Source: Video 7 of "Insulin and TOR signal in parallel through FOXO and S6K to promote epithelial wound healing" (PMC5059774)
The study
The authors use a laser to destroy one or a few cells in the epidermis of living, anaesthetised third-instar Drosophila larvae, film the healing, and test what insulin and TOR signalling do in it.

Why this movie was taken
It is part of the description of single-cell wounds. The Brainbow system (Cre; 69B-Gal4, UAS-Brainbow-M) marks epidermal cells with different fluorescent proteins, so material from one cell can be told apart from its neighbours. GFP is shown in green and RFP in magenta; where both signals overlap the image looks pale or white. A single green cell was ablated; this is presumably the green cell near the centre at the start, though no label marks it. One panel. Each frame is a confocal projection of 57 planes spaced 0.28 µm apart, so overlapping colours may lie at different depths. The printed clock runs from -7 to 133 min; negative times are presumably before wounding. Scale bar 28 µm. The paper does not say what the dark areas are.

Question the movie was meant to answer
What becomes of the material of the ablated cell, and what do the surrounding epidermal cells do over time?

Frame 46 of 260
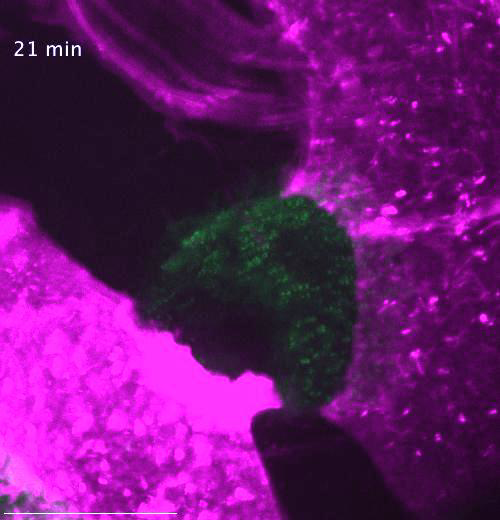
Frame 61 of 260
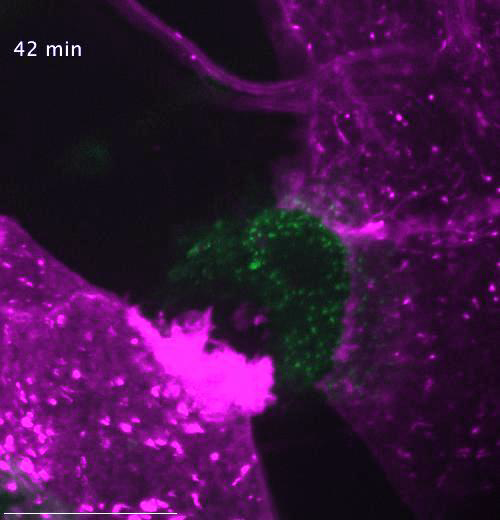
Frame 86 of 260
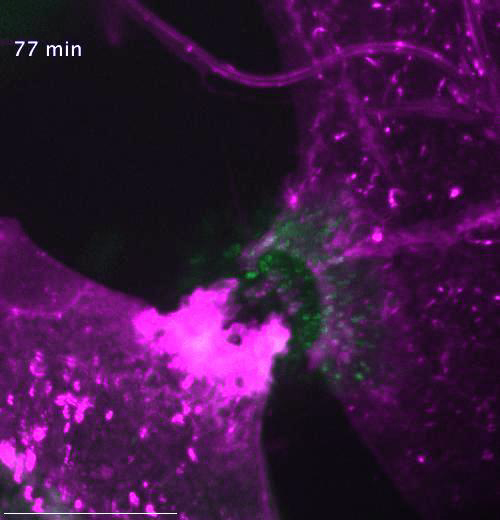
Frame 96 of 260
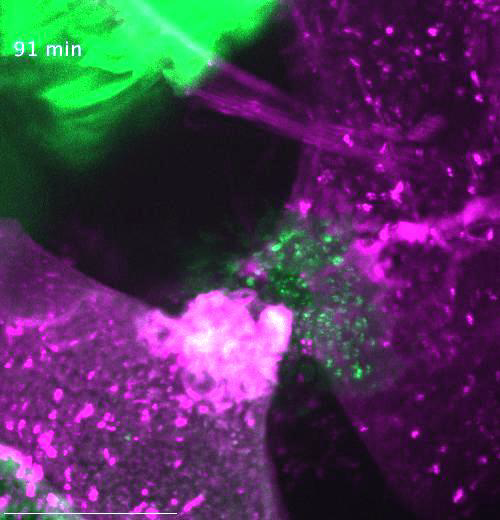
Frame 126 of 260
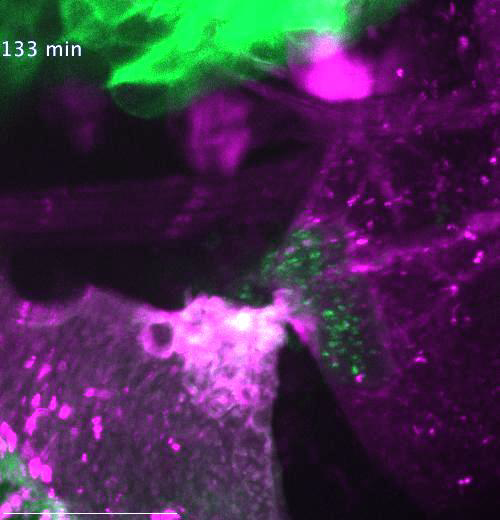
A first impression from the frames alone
Only the responding RFP cell slowly gains a cell-wide GFP-channel signal after its neighbour is killed. Seen: the cell turns from pure RFP to pale over tens of minutes, even far from the wound. The opposite RFP cells also overlap GFP debris but stay unchanged outside the debris patch, so a shared gain change or ordinary bleed-through does not fit easily. Inference: several causes remain. (1) The cell takes up the target's GFP. (2) It fuses or exchanges material with the live GFP cell beside it. (3) Cre recombines late in one of several transgene copies; known from other work, larval epidermal cells are polyploid, so one cell could hold both outcomes. (4) The wound switches on new reporter synthesis; some red proteins pass through a green immature state, but the background does not name the RFP. (3) and (4) need no transfer and would change how Brainbow uptake data are read.

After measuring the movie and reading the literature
One red neighbour gains cell-wide green after wounding
After a green skin cell in one fly larva was killed, one of three measured red cells became green across its visible body and the other two did not, but this single movie cannot show whether the green came from the dead cell, from a living green neighbour or from the red cell itself.

First, the limits: this is one wound in one larva, in compressed and partly saturated display data. The tests that would identify the source of the green (raw stacks, a tag converted only in the target, Cre removal, replicates) could not be run.

When one larval epidermal cell is killed, its neighbours close over it. Here the dead cell was green, and the RFP neighbour at lower left pushed a bright protrusion across it. That cell gained green over its whole visible body: 1 of 3 RFP cells measured, against 0 of 2 across the wound. Green rose from 16 to 54 while red fell from 159 to 119. After pedestal removal the late gain was 39.5 units, versus 1.0-3.9 in three control regions.

The first reader's time course needs correction. The green channel drifts: a living GFP cell, the debris and the responding cell all brighten around 84-98 min, and the black level also shifts by several units. Comparing 14 with 49 min, when the living GFP cell was similarly bright, leaves a rise of about 10 units after offset. Later kinetics are unclear: judged against the living GFP cell the gain levels off after 77 min, but judged against the debris it keeps rising.

By eye, green in this cell is diffuse and absent from the vacuoles that lack red, whereas debris against the opposite cells remains bright dots. Pixel correlation cannot support this, because it was high before green appeared. Diffuse green is not what sealed phagosomes alone would give. The authors describe engulfment and their arrows mark the dots. Figure 3b does show the responding cell turning olive, and its legend mentions colocalisation in the engulfing cell.

Three sources stay open. Dead-cell GFP may have reached the neighbour's cytosol; normalised total green ends near its starting value, but it fell to about a third at 7 min before recovering, which transfer alone does not explain. The cell may have made GFP itself, after late recombination or wound-induced expression. Or it fused with a living GFP cell: along its tail the green-to-red ratio climbs towards one, though that cell shows no clear RFP gain.

The nearest opened paper shows cytosolic GFP mixing between living epidermal cells after laser wounding in pupae; larval wound cells are known to fuse and engulf debris. A later paper by the same first author on larval syncytia could not be read. What is left is one under-described example, and a caution against reading Brainbow colour overlap as engulfment alone.

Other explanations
1. New GFP made by the RFP cell (late Cre recombination in one of several copies, or wound-induced expression): about 32%. For: near-uniform onset over the body; R falls as G rises (bleaching or gain could also lower R); total green recovers after 7 min; continuing rise relative to debris. Against: it must coincide with the wound and affect the cell with the protrusion; 0 of 2 other RFP cells changed. The construct's colour order was not found. Not tested.
2. Fusion with, or leak from, a live GFP neighbour: about 15%. For: along the tail G/R climbs from about 0.6-0.7 to about 1.0-1.4 towards a second GFP cell at the bottom; wound-induced fusion is established. Against: that cell's R stays near background (17-23) to 126 min, 30 at 133 min, so no clear reverse flow, although the last point is slightly up; overlap at the border could make the gradient. For the other live GFP cell (lower left), green excess is lower beside it than at the far right (26.7 versus 40.3 at 133 min), but it leaves the single plane by about 42-49 min, so its RFP gain is untestable.
3. Gain, offset, z-shift or optical overlap as the whole cause: about 10%; as part of the late rise: very likely. Against as the whole: reference-matched rise of about 10 units after offset; flat controls; both colours in one plane.
4. Red-to-green photoconversion or a green immature RFP: about 5%. Against: scaling with red predicts roughly 17-25 units in control regions; 1-4 were measured. A change confined to one cell would evade this test.

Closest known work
Nearest opened: PMC13597085 (Drosophila pupae): cytosolic GFP from labelled cells mixes into unlabelled neighbours within minutes of laser wounding, before borders break down. Same: cell-wide GFP gain near a laser wound. Differs: pupa, living donors shown, minutes rather than tens of minutes. 
PMC479041 (opened; larval puncture wounds): epidermal cells fuse from about 1 h and contain vesiculated debris-like material; no two-colour cytoplasm test in the passages read. 
PMC6352908 (opened): review of wound syncytia. PMC3434021 (opened): Cre red-to-green reporter mouse; background only. PMC7860123: abstract only. PMC4558245 (Wang 2015): tried, not in the open collection. 
Kakanj et al. 2022, EMBO J (larval epidermal syncytia): seen only as a citation, not found by search, not read; it may already contain this. 
Left as new: one larval example of cell-wide green gain in 1 of 3 RFP cells, visible but undiscussed in the source figure, cause unknown.

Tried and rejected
Common bleed-through: rejected by flat controls and by G rising while R falls. First pedestal curve was contaminated at low R and gave nonsense negative controls; replaced in a check. Haze from the bright green object at top left: raised G by about 30 in one dark region at 91 min, but dark tissue beside the responding cell stayed at 10-12.5. Texture correlation as evidence of a shared compartment: rejected, high before green appeared. Plateau as evidence for a finite pool: withdrawn, reference-dependent. Budget test: inconclusive. Diffusion gradient: soluble GFP should cross about 28 um faster than the 7 min sampling (established knowledge), so it does not discriminate. Reporter boost after wounding elsewhere: s3 shows overall dimming and s7 late GFP-Atg8a puncta; only frame means and views, no per-cell measurement, other drivers or reporters.

